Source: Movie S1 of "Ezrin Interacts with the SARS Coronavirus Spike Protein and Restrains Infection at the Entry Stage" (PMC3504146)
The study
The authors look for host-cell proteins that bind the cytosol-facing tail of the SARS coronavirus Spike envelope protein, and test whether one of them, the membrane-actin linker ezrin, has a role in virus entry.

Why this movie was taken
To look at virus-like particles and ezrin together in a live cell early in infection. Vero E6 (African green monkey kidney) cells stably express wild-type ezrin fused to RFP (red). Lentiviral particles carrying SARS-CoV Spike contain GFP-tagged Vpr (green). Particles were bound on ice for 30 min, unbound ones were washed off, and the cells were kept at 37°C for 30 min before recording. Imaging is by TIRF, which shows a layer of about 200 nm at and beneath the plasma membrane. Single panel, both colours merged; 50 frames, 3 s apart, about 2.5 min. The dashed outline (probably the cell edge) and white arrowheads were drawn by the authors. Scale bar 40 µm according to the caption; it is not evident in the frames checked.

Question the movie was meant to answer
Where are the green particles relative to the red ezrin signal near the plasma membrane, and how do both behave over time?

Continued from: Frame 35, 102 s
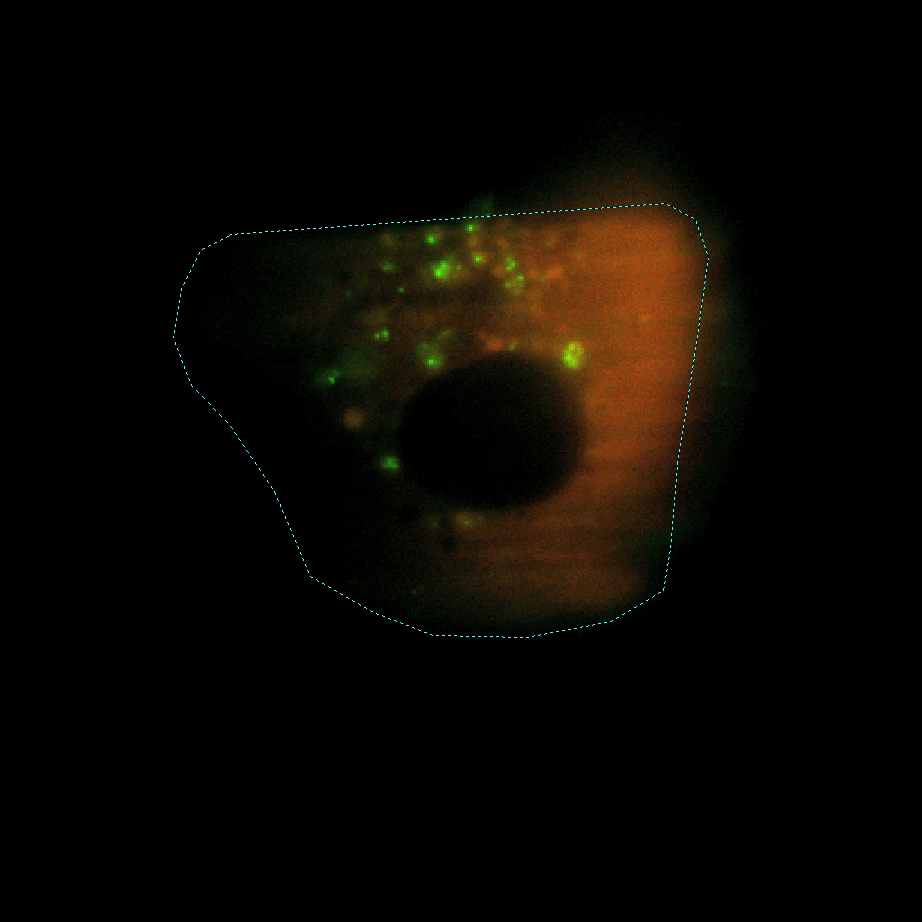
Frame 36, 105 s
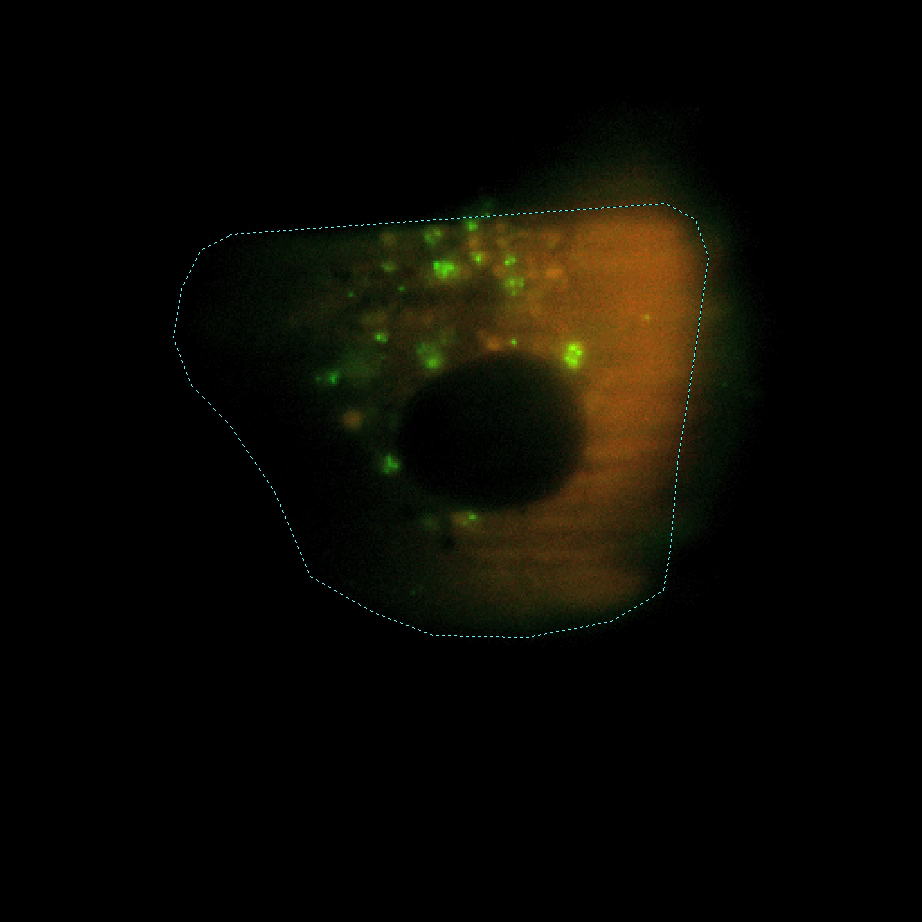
The virions keep shuffling inside their confined groups, and the core that had rejoined ezrin on the far side of the nucleus-like oval has already shifted again. Its Vpr-GFP punctum sharpens at the edge of the ezrin patch nearest the broad sheet, while the patch stays put. The overlap at 102 s was therefore brief; repeated short excursions still fit a core moving within a compartment only partly lined by ezrin, but also two neighbours without a physical link.

The arrowed juxtanuclear cluster's ring resolves into about four separate cores, still set around a dimmer centre and over ezrin. Several virions at the edge of one endosome would look like this. Near the cell margin, the chain gathers back into two clumps.

Along the oval, the faint Vpr spot becomes a compact punctum but stays clear of the neighbouring ezrin patch. The small spot within the sheet is sharply marked by Vpr, but this is no new arrival: Vpr has accompanied the ezrin there since about 9-15 s, through its earlier excursions, and now stays almost in place.

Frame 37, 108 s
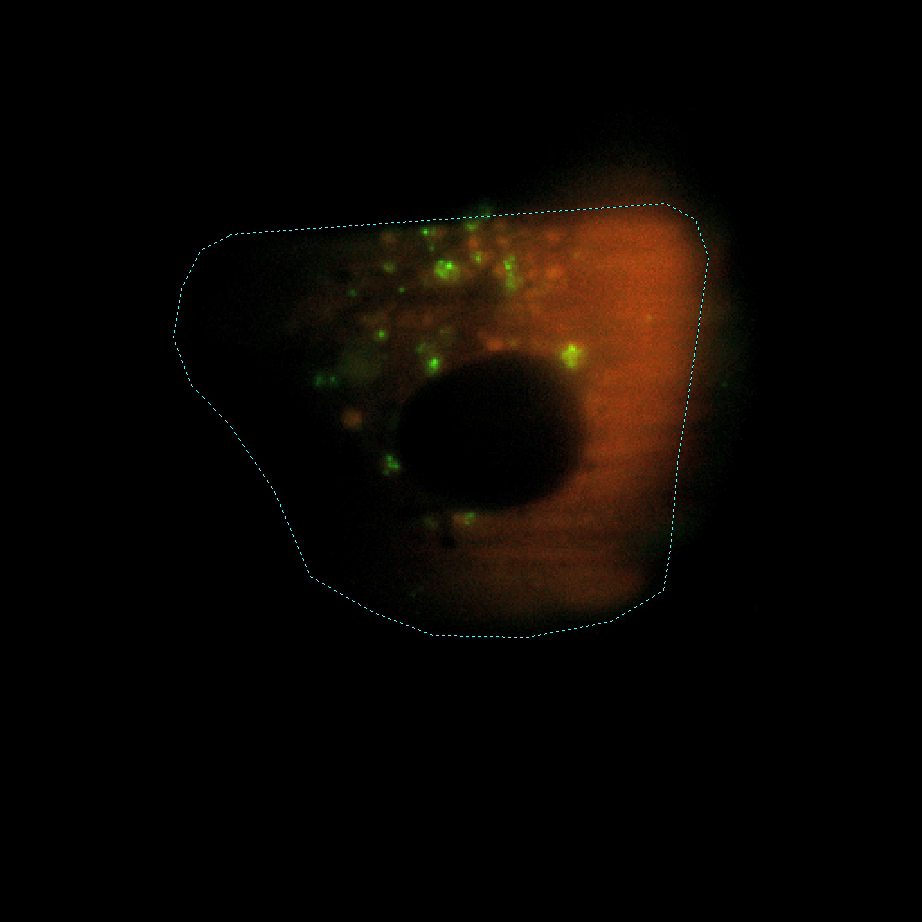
Virion cores keep changing position and focus within their sites while the ezrin patches hold still. Beside the nucleus-like oval, a diffuse Vpr-GFP clump sharpens into one bright punctum with a faint neighbour, even though Vpr falls relative to ezrin across the cell. That local gain therefore probably reflects a core moving into better focus, or cores overlapping. The brightest group near the cell margin opens into a rounded, dimmer-centred arrangement with one prominent core at its edge, as expected if virions lie around the inside of an endosome, while the two neighbouring clumps join into a chain again.

Along the oval, the punctum that was distinct at 105 s fades to a faint spot beside its ezrin patch, without moving onto it; this looks more like loss of focus than an encounter. On the far side, the core still sits at its ezrin patch's edge but is dimmer and less compact. The Vpr at the small spot in the sheet weakens with the cell-wide fall but remains distinct and stays with its ezrin.

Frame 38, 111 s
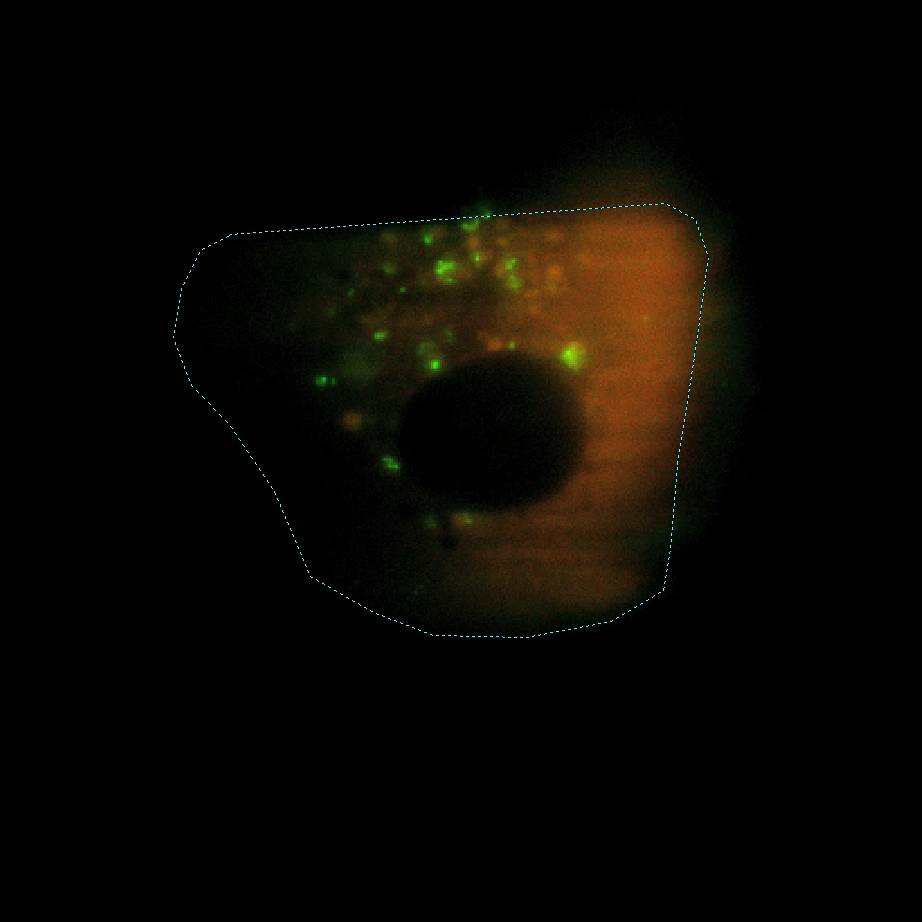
Virion cores keep reshuffling without leaving their sites. In the arrowed juxtanuclear cluster, the brightest Vpr-GFP now lies on the side away from the ezrin sheet, with a dimmer lobe toward it. Both still lie over ezrin, as expected if cores move inside one compartment. Near the cell margin, the brightest group's rounded arrangement becomes an open, C-shaped one, and the chain separates into two clumps again.

Along the oval, the faint Vpr spot is compact again at the same distance from its stationary ezrin patch. Vpr also rises cell-wide, but this repeated fading and return in place favours a change of focus over an encounter with ezrin. On the far side, the core instead loses definition despite that rise, and its Vpr blends into the ezrin patch's edge. It has probably moved or defocused there, so this is renewed proximity at most, not evidence of binding or fusion.

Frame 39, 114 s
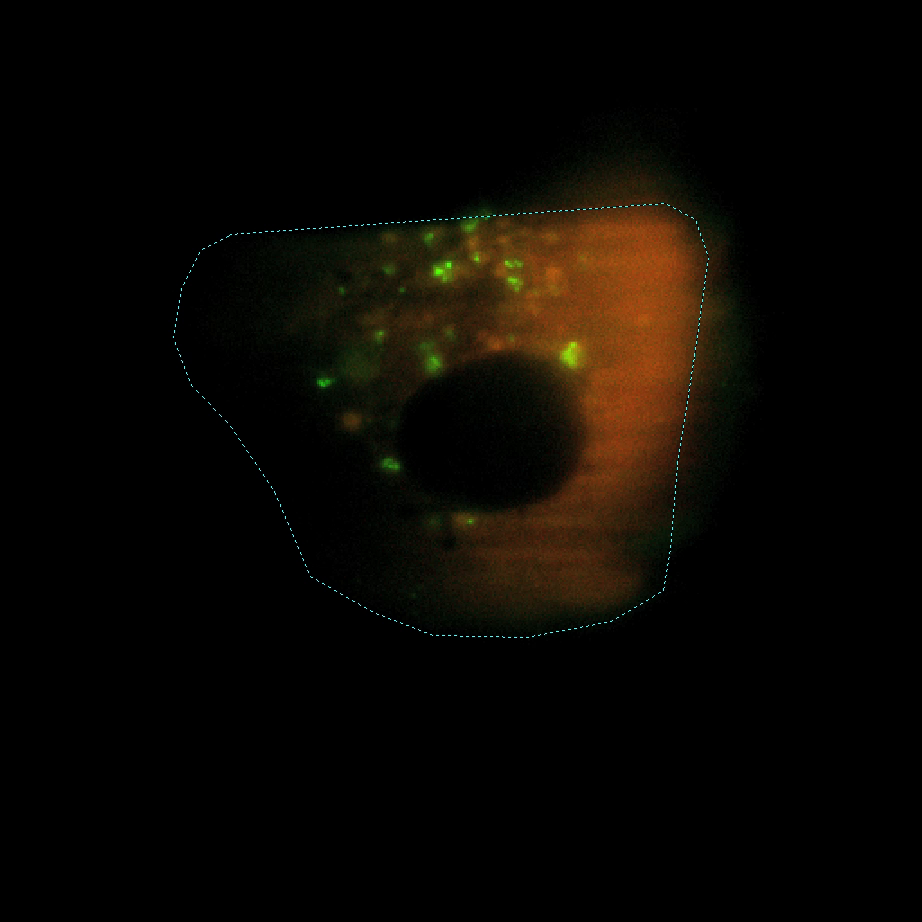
Virion cores rearrange again within fixed sites, and the far-side core is once more distinct at the edge of its ezrin patch nearest the broad sheet. Its Vpr-GFP sharpens although Vpr falls slightly relative to ezrin across the cell, so a local shift in position or focus is likely. The blending at 111 s was momentary; the pair stays close, but no stable overlap forms.

The arrowed juxtanuclear cluster changes from a bright core with a dimmer lobe to a wedge of strong Vpr, still over ezrin. Near the cell margin, the brightest group's C-shape closes into a few tightly packed cores, and one neighbouring clump spreads into a short row of puncta. Jostling inside multi-virion endosomes still fits best, though tethered clusters remain possible.

Along the oval, the faint Vpr spot dims and shifts slightly outward from the oval while its ezrin neighbour holds still, so it wanders locally without contact. In the sheet, the drifting body with both labels is faint but lies farther in than at 75-90 s.

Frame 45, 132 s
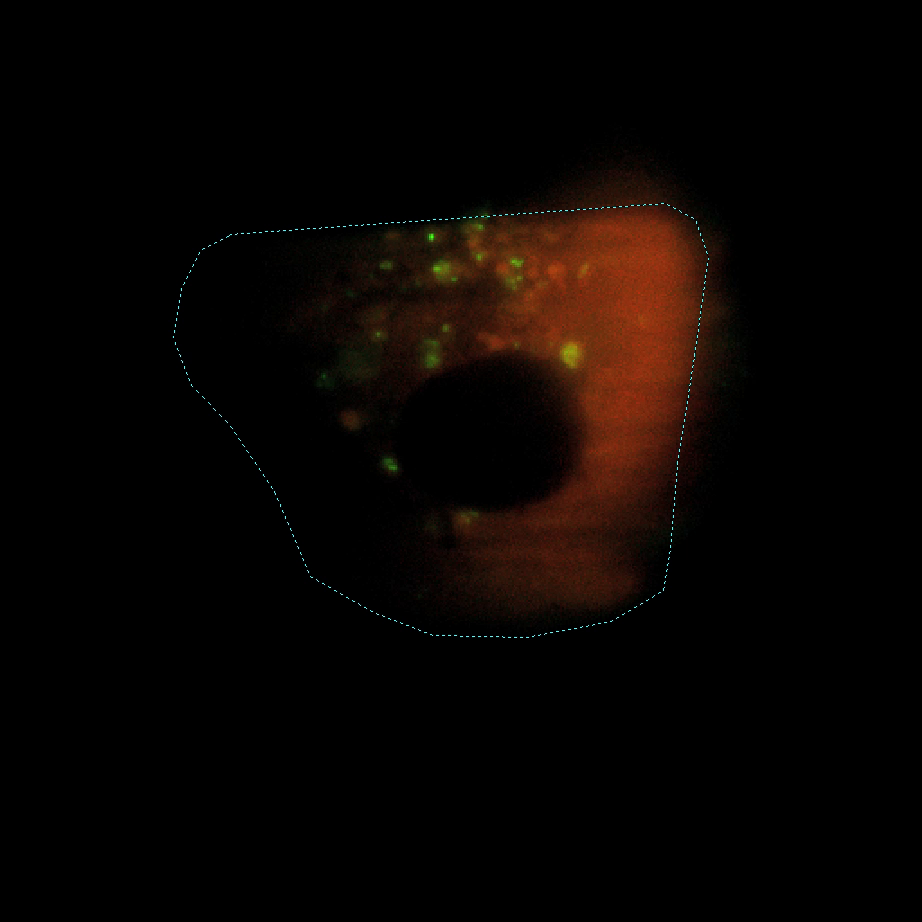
A virion and an ezrin body travel together into the broad sheet. The rounded ezrin structure with a Vpr-GFP core at its edge, which had begun to drift at about 60 s, dimmed at roughly 99-117 s and now brightens farther inward, on the sheet side of the large ezrin patch. Vpr shows two puncta at 123-126 s, and by 132 s an elongated body carries both labels. Since the two labels advance by similar distances while the large patch and oval stay, this is co-transport rather than chance overlap with diffuse ezrin. The drift is slow and uneven, unlike a sustained motor run; probably an ezrin-bearing endosome is being carried or pushed along the cortex. It does not establish that Spike's tail binds ezrin.

Elsewhere confinement persists. The two neighbouring clumps merge into a rounded group by 123-126 s, then partly separate, favouring one shared or two touching compartments. The arrowed cluster rounds up over ezrin, and the far-side core blends into its ezrin patch again. Near the margin, the new Vpr site peaks at about 126 s, as bright as established groups. The fall in Vpr at 132 s is cell-wide, so the ezrin-rich look is not recruitment.

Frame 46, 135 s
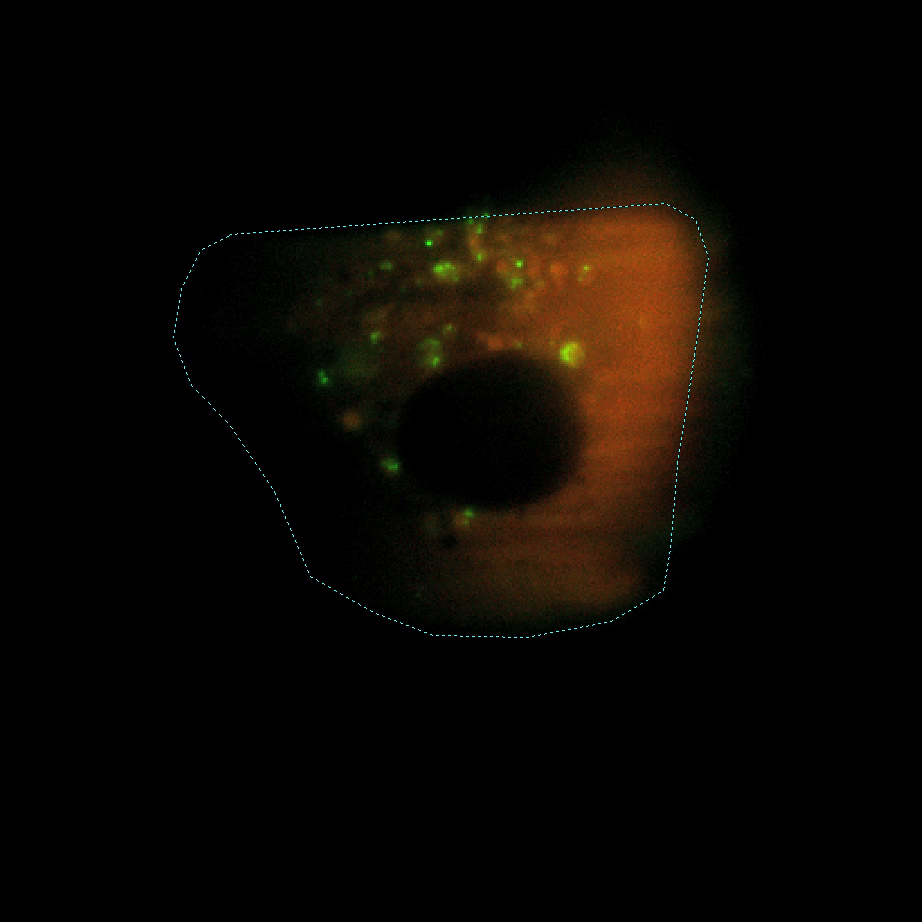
Virion cores reorganise again within fixed sites, while the structure that drifted into the ezrin sheet keeps its two labels partly resolved. Its Vpr-GFP forms a distinct punctum at one end, with a smaller one at the other, and broader ezrin lies around and beside them. Cores at the edge of an ezrin-bearing endosome would look like this. A particle merely touching a neighbouring ezrin structure is now less likely, because the two have moved together over the preceding minute.

The arrowed juxtanuclear cluster opens from a rounded mass into a C-shape, brightest on the side away from the sheet, and the group beside the nucleus-like oval forms an arc with one prominent core. Both again suggest virions around the inside of endosomes. The sharp core near the margin shifts slightly inward, still locally confined.

On the far side, the core separates from the bulk of its ezrin patch, so the blending at 132 s was brief. Vpr rises cell-wide, so brightening alone does not indicate particle arrival.

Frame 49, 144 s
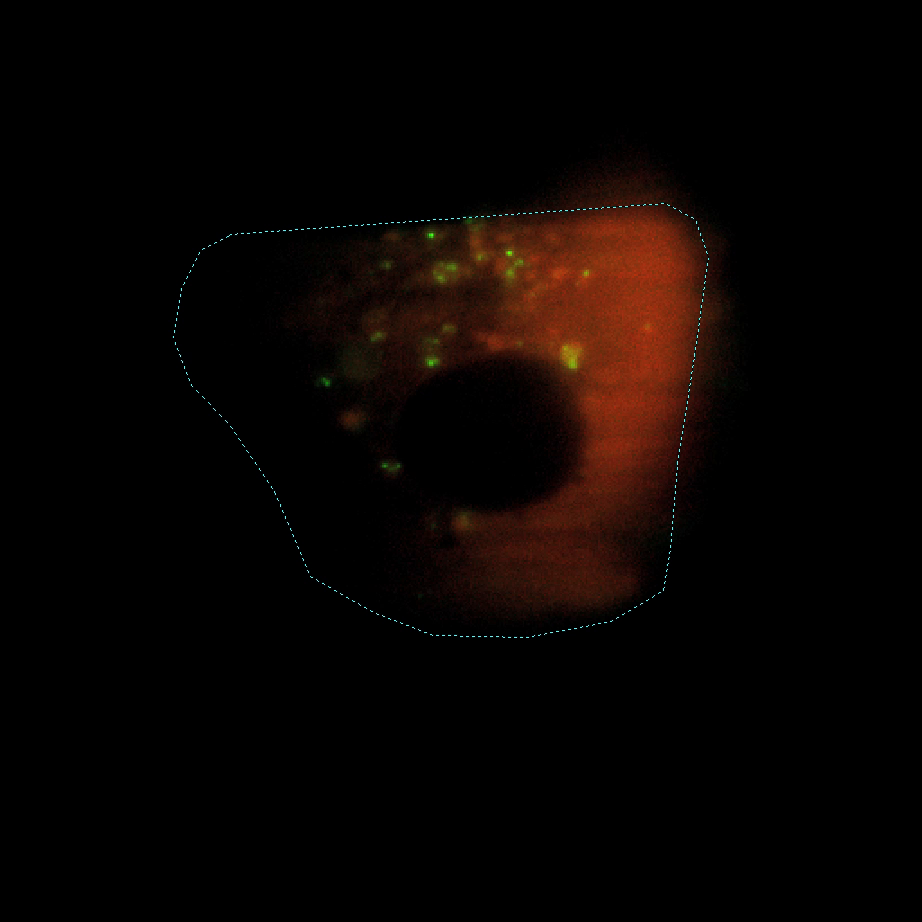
Virion cores keep turning over inside fixed sites, and several now resolve as separate puncta. Beside the nucleus-like oval, an outlying Vpr-GFP crescent becomes two puncta at opposite ends of a dimmer body, and a rounded group near the margin opens into about three cores. Both look like virions around the inside of shared endosomes. The sharp core near the margin returns outward by 138 s, so its inward shift was local wandering.

The structure in the ezrin sheet continues slightly farther inward with both labels. Its main punctum shifts around within the broader ezrin body, as expected for a core inside a compartment lined by ezrin, and the pair does not come apart. The arrowed cluster passes through several lobed shapes, always over ezrin.

The far-side core dims at 138 s, is distinct and separate at 141 s and is indistinct again at 144 s. The final loss coincides with a cell-wide fall in Vpr, so it shows neither binding nor core release.

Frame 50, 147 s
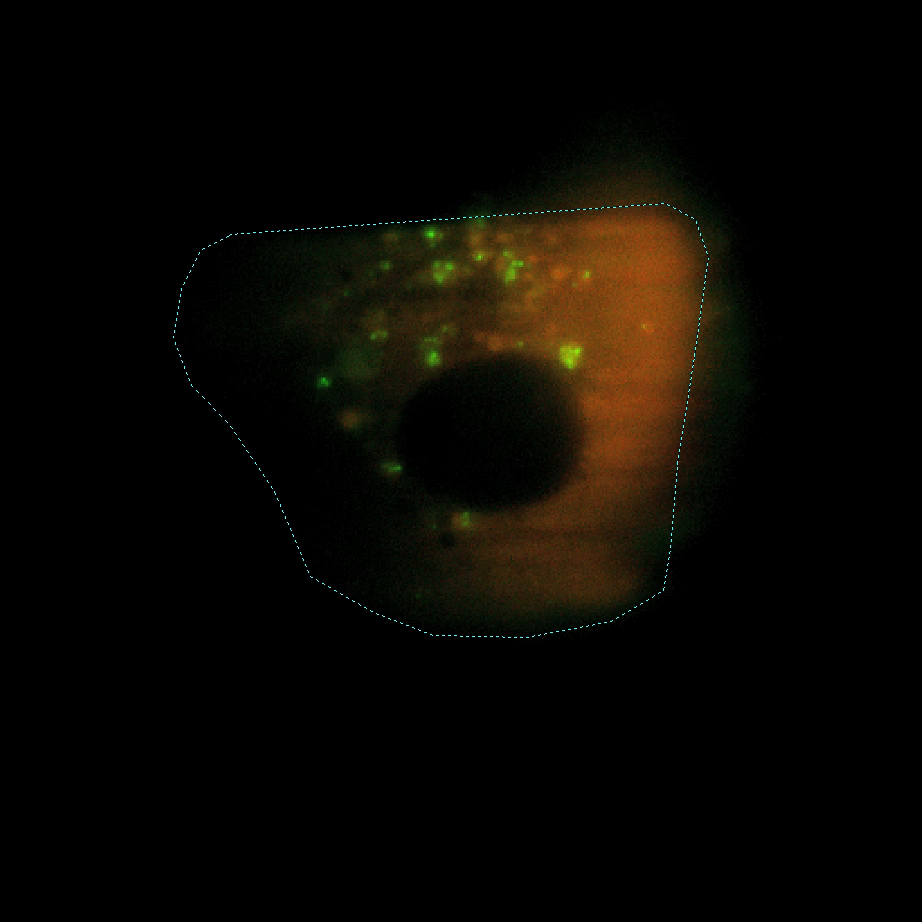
The virions end the recording mostly as they spent it, rearranging inside fixed sites. At the far side of the nucleus-like oval, a Vpr-GFP core is distinct again at the sheet-facing edge of its ezrin patch, so its loss at 144 s was temporary. Vpr rises cell-wide, but the core's off-centre position again fits a compartment only partly lined by ezrin, or two close neighbours.

In the group near the cell margin that had opened into about three cores, the sharp outer core fades despite that rise, while the cores deeper in the group form a denser cluster. The outlying crescent's two puncta give way to a short bar, brightest at the end nearest the oval. Cores probably moved or changed focus within shared endosomes. The arrowed cluster keeps both labels in place.

Over about 2.5 min, some particles stay beside or over ezrin and others do not. Two pairs do travel together: the structure now in the sheet, which has moved about one sixth of the oval's length since about 60 s, and the small spot farther out, which wandered back and forth. They share a moving structure, but the movie does not show Spike-tail binding, fusion or ezrin's role in entry.

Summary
SARS-CoV Spike on these particles would normally bind ACE2. In other work, such particles are taken up into endosomes, where proteases trigger Spike to drive fusion. Only then could particle-borne Spike's tail meet cytosolic ezrin. At 0 s, Vpr-GFP cores already lie in groups near one cell margin and around the ezrin-excluding oval, probably the nucleus. Ezrin-RFP forms a broad sheet and discrete patches.

Throughout 0-147 s, cores rearrange within seconds but most groups stay in place. Arcs and rings, such as the arrowed juxtanuclear cluster at 102 s, suggest several virions in shared endosomes, although tethered clusters remain possible. That cluster overlaps ezrin throughout. Two pairs move as units. A rounded ezrin body with a Vpr core at its edge, near the margin at 0 s, drifts from about 60 s into the sheet, by about one sixth of the oval's length, dimming at roughly 99-117 s on the way. A small spot in the sheet carries both labels outward until 27 s, inward by 36 s and partly back by 57 s. On the far side of the oval, cores beside an ezrin patch at 0 s fade, return from 42 s, move off by 72 s and rejoin its edge at 102 s. A Vpr site near the margin, almost dark at 24-54 s, brightens in place to a peak at about 126 s. Cell-wide signal shifts do not indicate recruitment.

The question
The movie answers this partly. Some particles lie over or beside ezrin: the arrowed juxtanuclear cluster (0-147 s), the far-side pair (0, 48, 102, 114 and 147 s), the drifting body and the small sheet spot (most frames), and, briefly, the large patch (9-60 s) and the patch along the oval (9-39 s). Many others, including the outlying pair beside the oval, have little ezrin, and some ezrin patches have no clear particle. Most particles shuffle locally and most patches stay put.

Two pairs travel together, so their overlap is not just particles seen against diffuse ezrin; their ezrin is also too strong relative to Vpr to be spill-over. A shared endosome or cortical structure would suffice. Vpr-GFP does not distinguish surface, endosomal and fused particles, and the visible oval makes a strict 200 nm depth doubtful. Spike-tail binding and a role in entry remain untested.

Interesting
1. Cores form reversible arcs and rings around dimmer centres (36, 90, 102 and 135 s). Virions may share enlarged endosomes. Confidence is moderate. Endosome markers with a fluid-phase dye, or correlative electron microscopy, would test this; a fusion reporter would show whether the virions remain intact.

2. Ezrin travels with a virion into the sheet (about 60-147 s), slowly and unevenly. Ezrin on the cytosolic face of an endosome could link it to moving actin; in HeLa cells ezrin has been found along endosomal membranes [PMC11820125]. Joint movement is clear, except for some doubt about identity while the body is dim; the cause is not. The far-side core's visits to its patch may be a related, partly lined compartment, with low confidence. Faster 3D imaging with membrane and actin markers, comparing wild-type ezrin with actin-binding mutants, would help. Unlabelled controls should exclude autofluorescence, and single-label controls bleed-through.

3. Most cores lie outside the strongest ezrin sheet from 0 to 147 s. A dense cortex might limit uptake or inward passage there, or carriers may simply gather elsewhere. The asymmetry is clear, but its cause is not: uneven illumination or cell attachment could contribute. Mapping binding from the start of warming across many cells, with ACE2, actin and a uniform membrane marker, and perturbing ezrin, would test this.

